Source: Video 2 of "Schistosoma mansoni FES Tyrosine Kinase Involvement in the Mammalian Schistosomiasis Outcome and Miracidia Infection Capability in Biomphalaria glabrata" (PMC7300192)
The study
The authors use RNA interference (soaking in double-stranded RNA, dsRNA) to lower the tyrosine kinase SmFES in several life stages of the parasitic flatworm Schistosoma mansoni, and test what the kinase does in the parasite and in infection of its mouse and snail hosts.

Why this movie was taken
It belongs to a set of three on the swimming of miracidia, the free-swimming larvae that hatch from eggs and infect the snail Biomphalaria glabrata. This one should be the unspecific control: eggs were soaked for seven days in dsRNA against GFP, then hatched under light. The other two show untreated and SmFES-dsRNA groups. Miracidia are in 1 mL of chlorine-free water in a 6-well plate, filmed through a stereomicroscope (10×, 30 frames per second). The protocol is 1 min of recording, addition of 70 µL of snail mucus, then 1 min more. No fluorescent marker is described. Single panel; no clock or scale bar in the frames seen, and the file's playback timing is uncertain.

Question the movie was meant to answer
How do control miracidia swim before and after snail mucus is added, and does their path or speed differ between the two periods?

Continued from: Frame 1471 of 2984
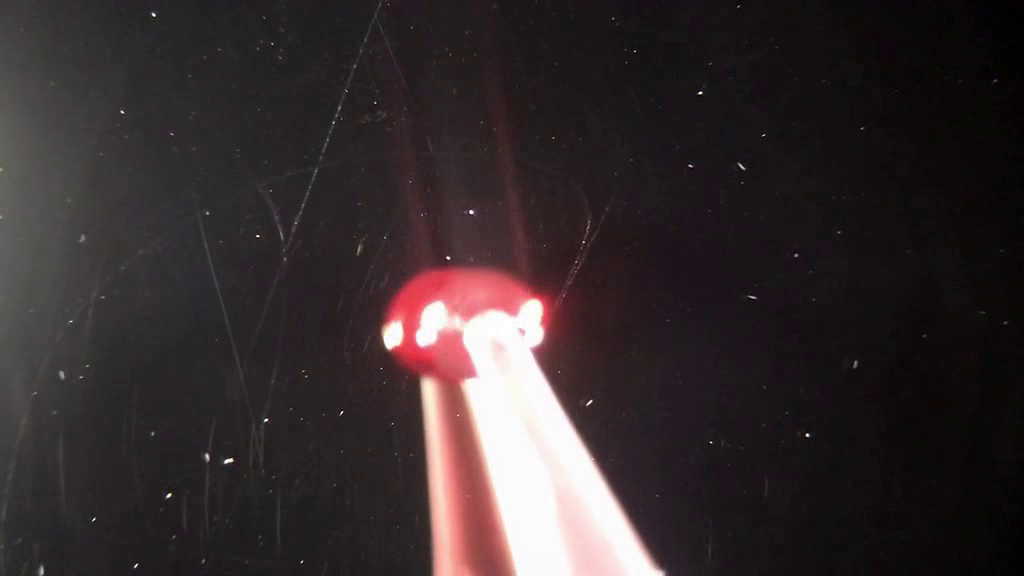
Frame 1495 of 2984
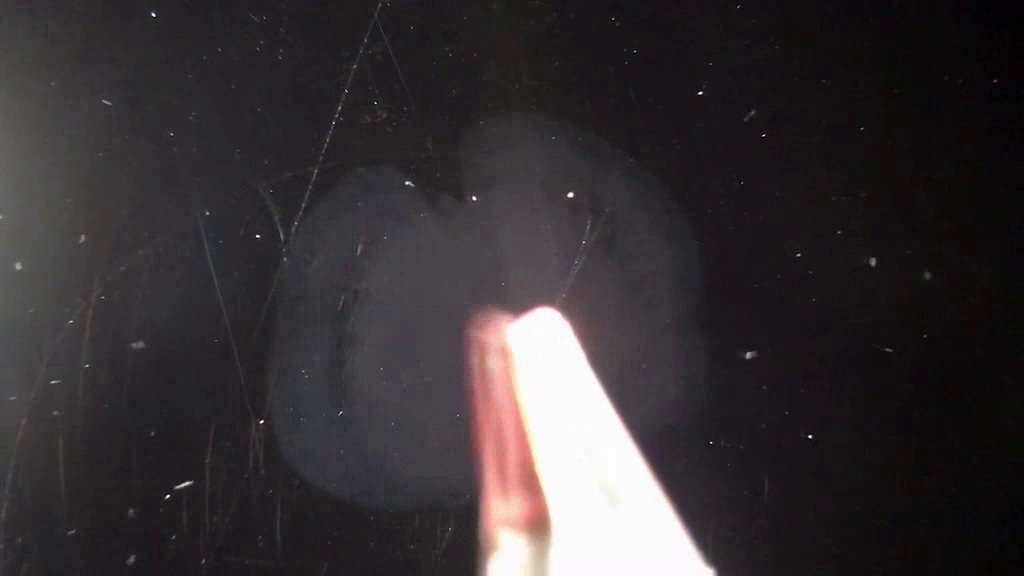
The miracidia are now exposed to the mucus for the first time. The drop changes shape in the last sample before release, then is gone from the tip at the next, and a pale, lobed cloud spreads around it. This is probably the mucus merging with the water and thinning out, one lobe perhaps being a reflection. The drop evidently hung above the water until this moment.

Until then two larvae to the right of the drop swam straight, diverging courses at even steps. At release, bodies around the tip lie abruptly farther out. A likely match for the larva nearest the pipette has jumped several times its usual step. The bright, slowly drifting body at lower left is thrown outward by about five of its own lengths within five frames, after a long period of creeping far less than one length in that time, while points probably stuck to the plastic stay fixed. An outward surge of water, perhaps helped by surface-tension differences, explains this better than swimming, so it is not a behavioural response to host cues.

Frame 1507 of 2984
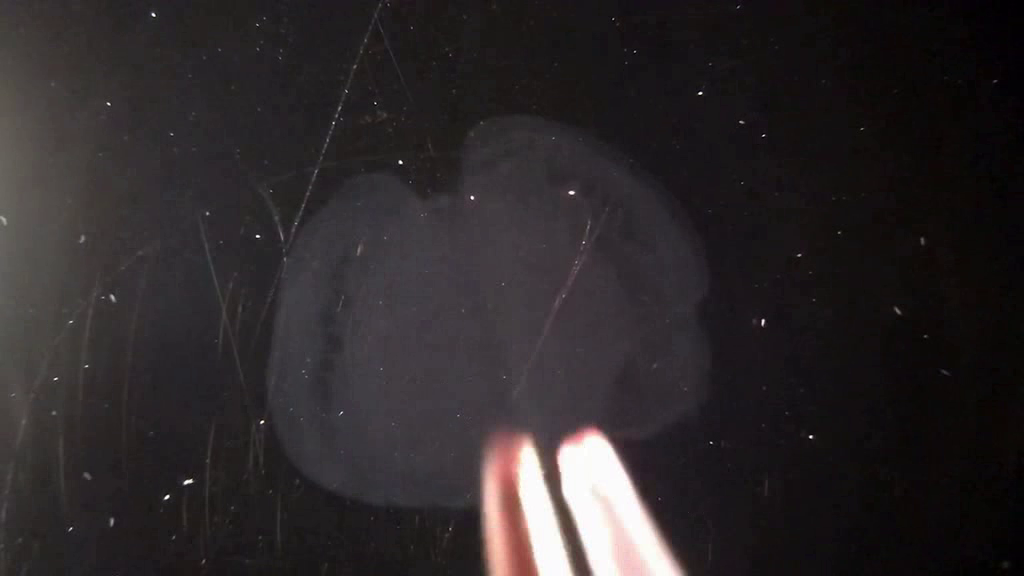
The mucus has stopped spreading quickly, and miracidia outside it are running again on courses of their own. The pale, lobed pool keeps nearly the same outline as the pipette withdraws, apart from slight changes at its upper notch and right margin. The entry surge has probably died away, leaving the mucus as a sharply edged pool, though dissolved signals could already extend past the visible edge. The bright drifting body at lower left, streaked at release, is now compact and almost still, which supports a brief push of water.

To the right of the pool, one larva moves down and away with its body along its path, while another probably continues outward in even steps and a third seems to climb. Such diverging headings favour ciliary propulsion over the fading surge. None turns back or circles at the margin. Few clear swimmers lie inside the pool, probably because water pushed them out or haze hides them, so this is not evidence of avoidance; it is too soon to judge a host response.

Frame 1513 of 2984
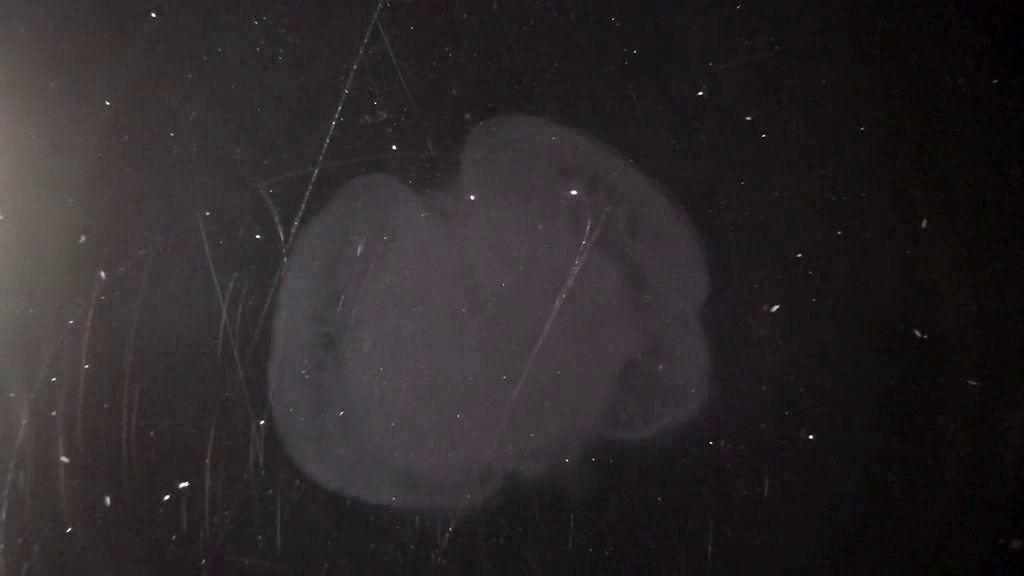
The miracidia outside the mucus are swimming freely, and none has yet turned back toward it. Right of the pool, one larva climbs almost straight, a second runs down and away, and a third leaves obliquely upward. At the left, two move mainly up the field while another heads more to the side. These differing paths favour ciliary propulsion, but most have an outward component and the bright drifting body at lower left shifts slightly outward too, so some of the push from the drop's entry may remain.

With the pipette gone, the pool keeps its outline; it looks brighter probably because the camera readjusts once the glare leaves, not because mucus is still spreading. Its newly uncovered lower margin is ragged and soft, perhaps where the withdrawing tip disturbed it. The points visible inside hold their places, so no larva is clearly swimming there. Paths are still straight, with no circling yet in response to host cues, but the interval is very brief.

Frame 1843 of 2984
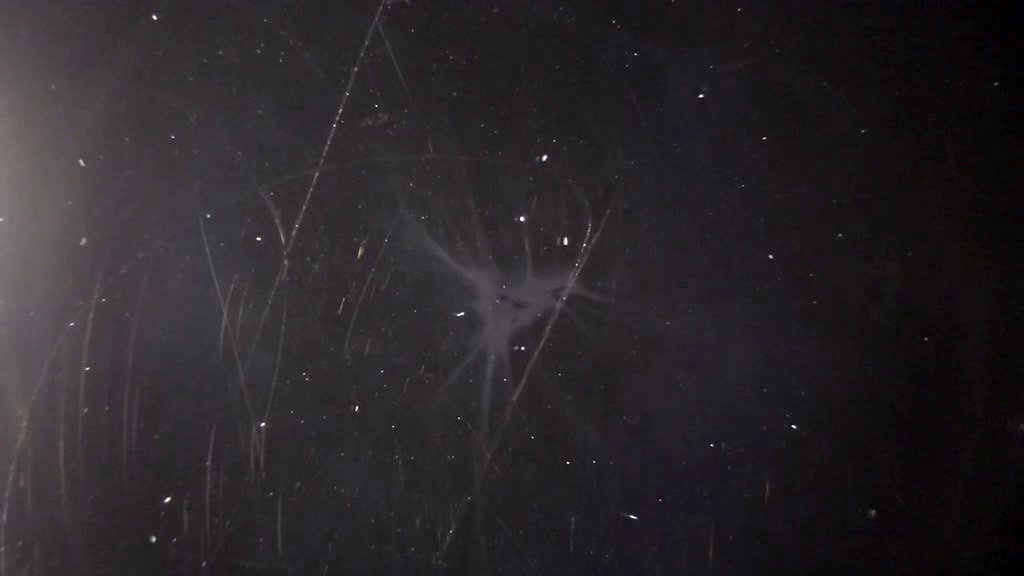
The miracidia change how they swim, which is the expected response to snail cues. Their earlier straight runs give way to short, bent paths at roughly half to two thirds of the former pace, and heading now swings by tens of degrees in the time it used to shift by a few. Two larvae show it directly: one comes in from the right and one from below, nearly straight, then both slow on reaching the mucus around frames 1640–1660 and twist and loop beside it to the end of the interval, several times longer than a straight swimmer needs to cross that water. Another loops in a small circle far from the mucus, so dissolved signals have probably spread well past the visible edge.

Meanwhile the pool collapses into a small, star-shaped remnant, most of it before frame 1750, with arms that then thin slowly. Small passive bodies at the former left edge and above drift inward and stop as the collapse slows, so converging flow, gel retraction or both draw the thick mucus together. That flow may have helped the first arrivals, but it cannot make them loop and reverse.

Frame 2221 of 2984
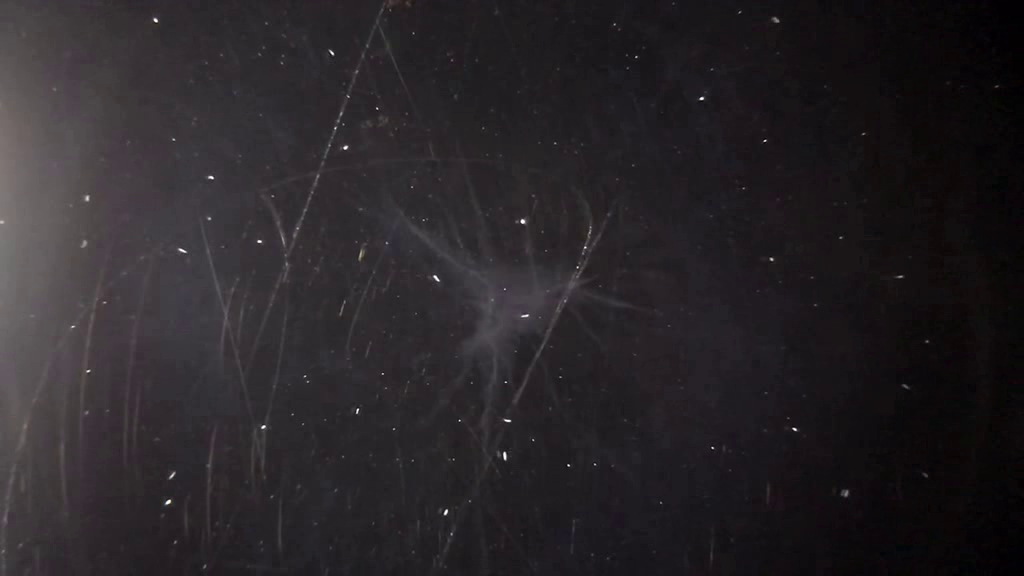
The miracidia stay in the slow, winding mode and are now plainly lingering at the mucus. Three or four larvae at a time meander, reverse and cross one another within a few body lengths of the remnant, where about one straight swimmer at a time used to pass. Their pace is about half that before mucus, and their headings swing by 30 to 40 degrees over a distance once covered almost straight. In other work raw *Biomphalaria* mucus likewise confines miracidia to the zone where it is applied (PMC6358113). Turning more and swimming slower would hold a larva near a host without its having to steer up a gradient. A few larvae still cross in straight lines, so the switch is not complete. None is seen to settle, so contact with mucus does not visibly trap them.

The remnant has stopped collapsing. Its body holds roughly its size while its dark gaps fill, its edges blur and a small lobe bulges at lower left, so the mucus is probably hydrating and dispersing. Fine points within and around it barely move, so continuing inward flow is a poor explanation for the larvae's presence.

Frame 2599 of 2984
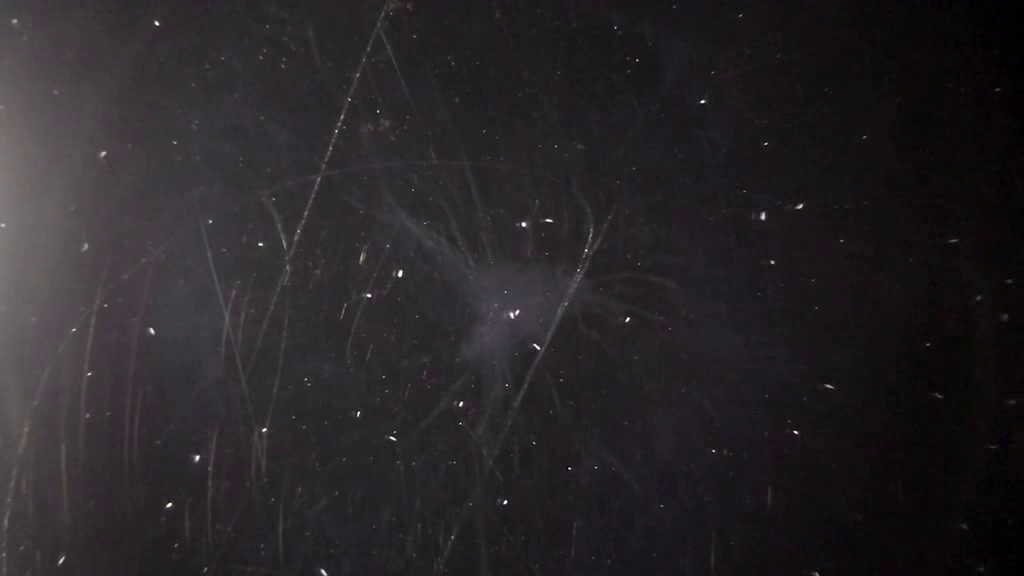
The miracidia accumulate in view while they swim slowly on looping paths. Swimmers in the field rise to about twice the number before mucus, and around five at a time lie within some fifteen body lengths of the remnant, where one or two passed before. Animals far from it wind and double back too, so the cue has probably spread through much of the water, and the gathering is broad more than tight. Two larvae meet at the centre of the remnant late in the interval and circle there. Slower, more tortuous swimming keeps each animal in the same patch longer, which by itself would raise local density.

One bright body below the remnant creeps toward it at less than a tenth of the earlier swimming pace. Its axis points along its path and tips slowly from side to side, unlike the drifting body before mucus, which held its orientation as it was carried. It is therefore more likely a sluggish larva than passive debris, though weak flow could assist it.

The remnant's body and lower arms grow more diffuse, consistent with mucus dispersing and any chemical gradient becoming broader and shallower.

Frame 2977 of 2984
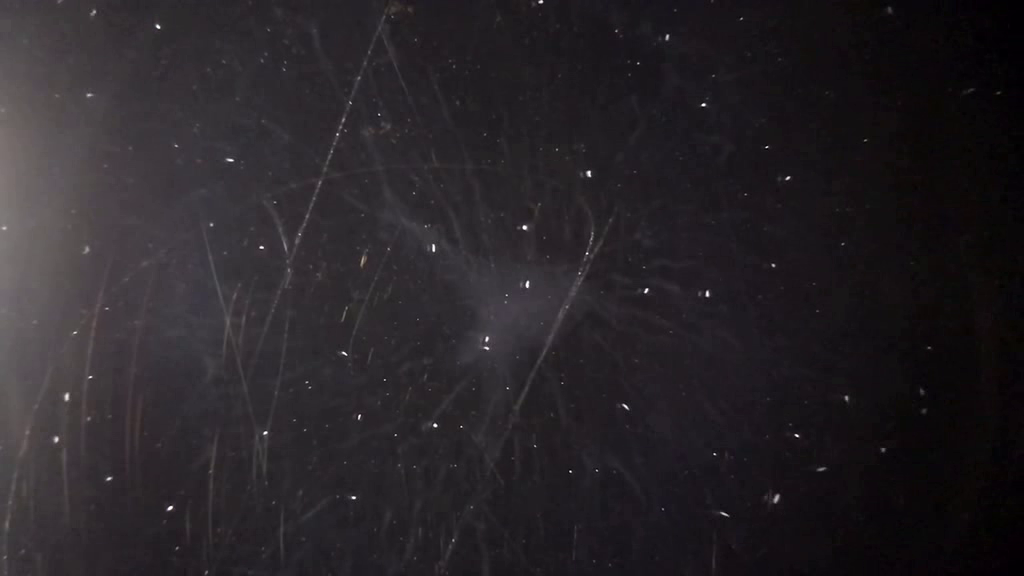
The miracidia remain in the slow, turning mode to the end, and the field now holds more than twice as many swimmers as before mucus. They loop within small patches, both around the remnant and far from it, while a few still run straight. The gathering stays broad: the remnant itself has only a few larvae at a time.

At the remnant's lower lobe one larva stays for over a hundred frames, having probably crept in from below. Another winds across the mucus and joins it near frame 2891; the two then stay in contact, turning about each other without leaving. This is the closest thing here to settling, and it suggests local arrest where mucus is thickest, though stickiness or contact between larvae could also hold them.

A second slow body passes the left side in a regular zigzag, its axis swinging back and forth about every 20 to 25 frames. That rhythm fits a larva spinning slowly as it swims, not passive carriage.

The mucus's arms fade and its body stays diffuse, so host cues have probably spread. GFP-dsRNA larvae clearly keep both motility and a response after mucus.

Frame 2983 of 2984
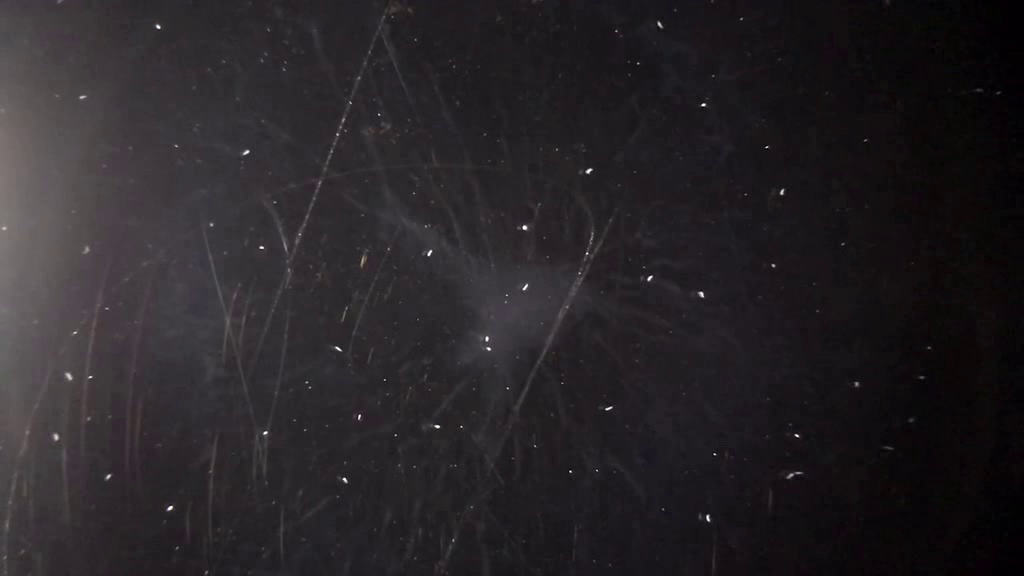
The miracidia finish still swimming slowly and still turning, with some held at the mucus and others spread through the water. The interval is only a few frames long, so it shows one short step. In it, the pair at the remnant's lower lobe keeps its place in close contact, barely shifting. One larva at the centre of the remnant and another to its upper right swing their bodies round while advancing only a fraction of a body length, and others farther off move by one to two lengths on differing headings.

Turning nearly in place is the same behaviour seen on a longer scale since the mucus entered, and it would keep a larva close to a host. One step alone could also come from swimming steeply up or down, or from spinning about the body axis.

Motility thus persists after GFP dsRNA, and the path has changed from straight running to slow, repeated turning.

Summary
Miracidia do not feed; they spend stored glycogen to drive epidermal cilia while searching for a snail. In this movie the GFP-dsRNA controls swam dispersed, on independent headings and in long, nearly straight runs from frame 1 until the pipette arrived (1346–1366). They neither gathered at the tip nor fled it, although one turned sharply (by 1387). The mucus drop appeared by 1423, hung above the water, and entered it between 1491 and 1496, pushing nearby bodies outward. By 1507 larvae outside the pool were running again. The pool then collapsed into a star-shaped remnant, mostly by 1750, which later grew more diffuse. From about 1600 the larvae switched to slow, looping paths, and two that reached the mucus near 1640–1660 stayed beside it beyond 1840. Swimmers in view rose to more than twice the earlier number by the end, spread broadly, with a modest excess near the remnant. Two larvae remained in contact at its lower lobe from 2891 to the end.

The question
Yes: path and speed both differ. Followed at five-frame spacing, larvae before mucus advanced evenly by a little over two body lengths per step and changed heading by about 6 degrees. After 1700 the typical step was about half and the heading change about 40 degrees; net travel over 50 frames fell from 99% of path length to about 70%. The baseline was steady for some 1,350 frames, so the change follows the addition and not gradual fatigue. In other work a snail fraction and a snail peptide also slow miracidia, raise turning and make paths more tortuous (PMC6358113). GFP dsRNA has thus not abolished motility or this response. The untreated and SmFES-dsRNA movies show the same direction of change, with roughly halved speed and more turning, so these movies alone give no clear sign that SmFES loss removes it. Limits: one movie per group, no drop of plain water to control for stirring, tracks that may count one animal twice, and no scale or certain frame rate for absolute speed.

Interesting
1. Larvae far from the remnant also slow and loop (1720–2983), probably because dissolved cues outrun the visible mucus. Confidence is good for the behaviour, moderate for the cause. Labelled mucus, heat-treated mucus, plain water and an inert gel, with tracks scored blind, would separate chemistry from stirring and texture.

2. The mucus pool shrinks to a star-shaped remnant (about 1530–1750), and passive bodies drift inward with it. I am sure of the collapse, unsure whether flow or gel retraction drives it. Larvae may then meet both a gel and a spreading signal. Tracer beads, with and without larvae, would tell.

3. Straight swimmers rock their body axis by about 7 degrees around a smooth path, and one slow larva zigzags every 20 to 25 frames late on. This probably reflects spinning along a helical course, which could help larvae sample chemical gradients. Confidence is moderate; high-speed, two-angle filming would test it.

